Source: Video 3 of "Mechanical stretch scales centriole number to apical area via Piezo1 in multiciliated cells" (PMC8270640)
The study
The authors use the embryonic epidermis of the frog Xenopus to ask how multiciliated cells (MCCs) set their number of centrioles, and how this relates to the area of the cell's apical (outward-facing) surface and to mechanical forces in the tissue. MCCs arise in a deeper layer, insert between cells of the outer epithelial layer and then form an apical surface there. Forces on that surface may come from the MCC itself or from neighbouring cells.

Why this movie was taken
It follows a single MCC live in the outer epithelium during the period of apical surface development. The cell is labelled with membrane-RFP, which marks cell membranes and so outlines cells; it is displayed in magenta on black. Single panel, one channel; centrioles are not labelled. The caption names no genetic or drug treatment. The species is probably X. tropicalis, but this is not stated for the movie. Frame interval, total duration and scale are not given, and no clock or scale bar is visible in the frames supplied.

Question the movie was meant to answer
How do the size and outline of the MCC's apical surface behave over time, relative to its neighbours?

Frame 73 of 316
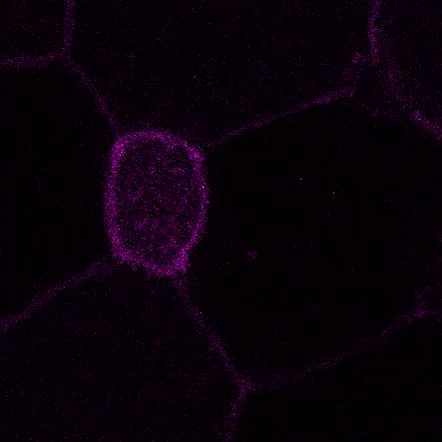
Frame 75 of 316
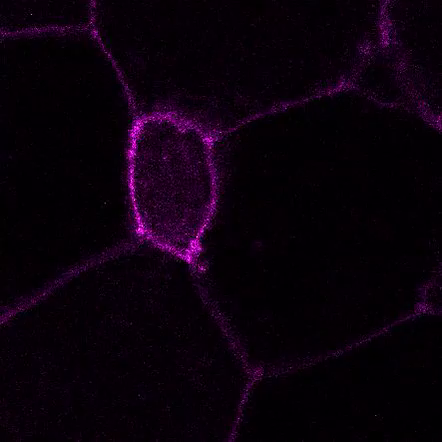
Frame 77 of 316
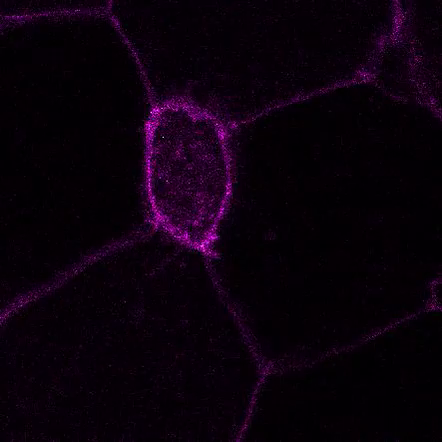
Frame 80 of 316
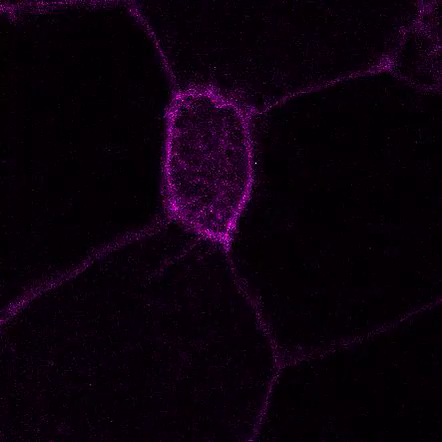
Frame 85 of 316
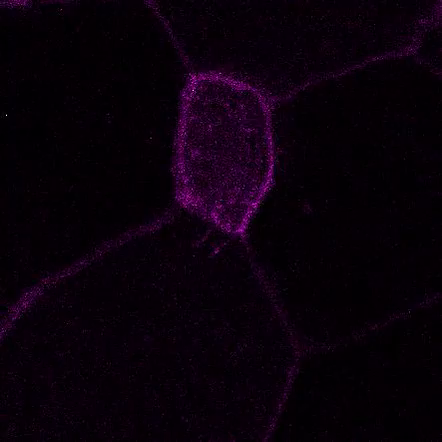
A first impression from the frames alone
A brief, reversible contraction of the MCC apical surface interrupts its expansion. Seen: the MCC is clearly shorter and smaller at frame 91 than at frame 85. The top contact is dented. By frames 100-109 the cell has re-expanded and is wider than before. Earlier notes record that the neighbour boundary beyond the tip did not shorten, so the tip was not simply pushed in by compression from that end. Known: the notes cite work in other Xenopus MCCs where triggered calcium bursts cause brief apical contraction. Inference: this may be a spontaneous pulse of actomyosin contraction in an untriggered cell, after which growth continues like a ratchet. Part of the size change could be focal, because frame 85 is blurred and frame 91 sharp.

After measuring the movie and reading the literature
Growing ciliated cell briefly shrinks, then re-expands
While one multiciliated frog skin cell was enlarging its outer surface, that surface shrank by about a fifth over six frames and regained its size over the next nine to eleven; the movie cannot tell whether the cell itself or the moving tissue caused it.

As a multiciliated cell emerges at the frog skin surface it enlarges its outer face. The first reader saw this cell smaller at frame 91 than at 85, then re-expanding. This report concerns one event in one cell; nothing in the movie reports calcium, myosin or actin.

The shrinkage is seen. Outer area falls from 13389 px² at frame 86 to 10837 at 92 (-19%) and is back to 13254 by 102; three outlining methods agree. In 138 control windows of equal length the largest fall was 7.5%. The movie is refocused exactly at 90->91, so focus matters: that step alone gives -6.6%, among the largest of 22 refocuses. But 12% was lost before it, the area fell further afterwards, and correction for sharpness leaves -18% and +23%. The strictest comparison, at near-equal sharpness but starting before the peak, leaves 5-11%. The long axis shortens by 14% and the cell ends wider, as described.

The cause is not settled. Two outer neighbour vertices approach by only 3-4% while the cell's long axis falls 14%, so the cell is not merely scaling with the sheet. That favours a contraction of the cell. Three results speak against a simple cell-driven pulse. The tissue change is at or beyond the limits of its controls, and tissue spacing recovers earlier (half recovery at frame 94 against 97; best correlation with tissue leading by two frames). The gaps between cell edge and vertices widen by 5%, which would suggest inward pull, but controls do the same, and the gaps peak late. Finally, frames 74-85 are a large sliding of the field that draws the cell out to its greatest length, and an 11% dip occurs as sliding starts. Recoil, alone or as a trigger, is therefore almost as likely (40%) as a cell contraction (45%). The ratchet idea has no support.

The paper does not report or plot the dip. Figure 4b gives three widely spaced stills, and the text uses the movie only for cell shape. The three other movies opened are rotating single volumes and cannot test it.

The proposed biology is in print. Wiegel et al. 2025 (PMC11942550) say Xenopus MCCs show repetitive calcium transients coinciding with apical contractions, propose cycles of contraction and re-expansion, and measure -19.3 ± 10.0% after triggered bursts. Two older papers on MCC emergence could not be opened.

Verdict: a genuine transient shrinkage of a kind already described, cause undecided. A stack-based movie with a calcium reporter, in still and in stretched tissue, would separate contraction from recoil.

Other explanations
(1) Tissue motion or recoil, about 40%. From frame 74 to 85 the field slides by about 50 px horizontally and 25-30 vertically (landmark B) and the cell is drawn out to its greatest length; shrinkage begins as sliding ends. For: a smaller dip (-11%, frames 73-76) at the onset of sliding; B-T change at or beyond the control extremes, and leading the cell in recovery. Against: the cell changes about four times more in length than the tissue spacing, and loses area rather than only changing shape. A softer cell in a strained sheet could do this, which is untested.
(2) Focal-plane artefact, about 12% as main cause; several per cent of the size change is likely focal. For: area-sharpness r = -0.61 and a large refocus step. Against: correction leaves -17.7%; fall before and after the refocus; recovery persists in sharp frames 102-105.
(3) Active squeezing by a neighbour, about 3%; the left neighbours have no trackable vertex in the field, so it cannot be fully tested.

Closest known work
PMC11942550 (Wiegel et al. 2025; opened). Same: developing Xenopus epidermal MCCs; says repetitive calcium transients after intercalation coincide with apical contractions and proposes repeated contraction, relaxation and re-expansion; light-triggered bursts cut area by 19.3 ± 10.0%, 7.5 ± 6.1% with blebbistatin. Differs: quantified contractions were triggered and recorded for 180 s; here there is no reporter, no known frame interval, and concurrent tissue motion. Its figures were not viewed, text and legends only. Left as new: only one unmeasured example in an untriggered cell, and its coincidence with tissue sliding.
PMC12274442 (2025; opened): spontaneous calcium transients in emerging MCCs, but with net surface expansion over 30 min; no brief contraction in the passages read.
PMC8270640 (source; opened): dip not reported.
PMC4735878 and PMC5278671 (two Sedzinski papers on MCC emergence): not in the open collection, so earlier reports of fluctuation cannot be excluded.

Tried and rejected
Pure focus artefact: made unlikely by correction, the 22-refocus control and near-equal-sharpness frames, though those reduce the size to 5-11%. Single-outline error: rejected by three outlines. Uniform tissue compression by the same fraction: rejected (3-4% against 14%). My own earlier argument that widening gaps prove inward pull: withdrawn, within control noise and late. Spliced or repeated frames in the window: none evident; near-black frames 280-281 lie outside it. Later 6-7% dips as further pulses: not claimed, they are at or near refocuses. Minutes per frame: not derivable.

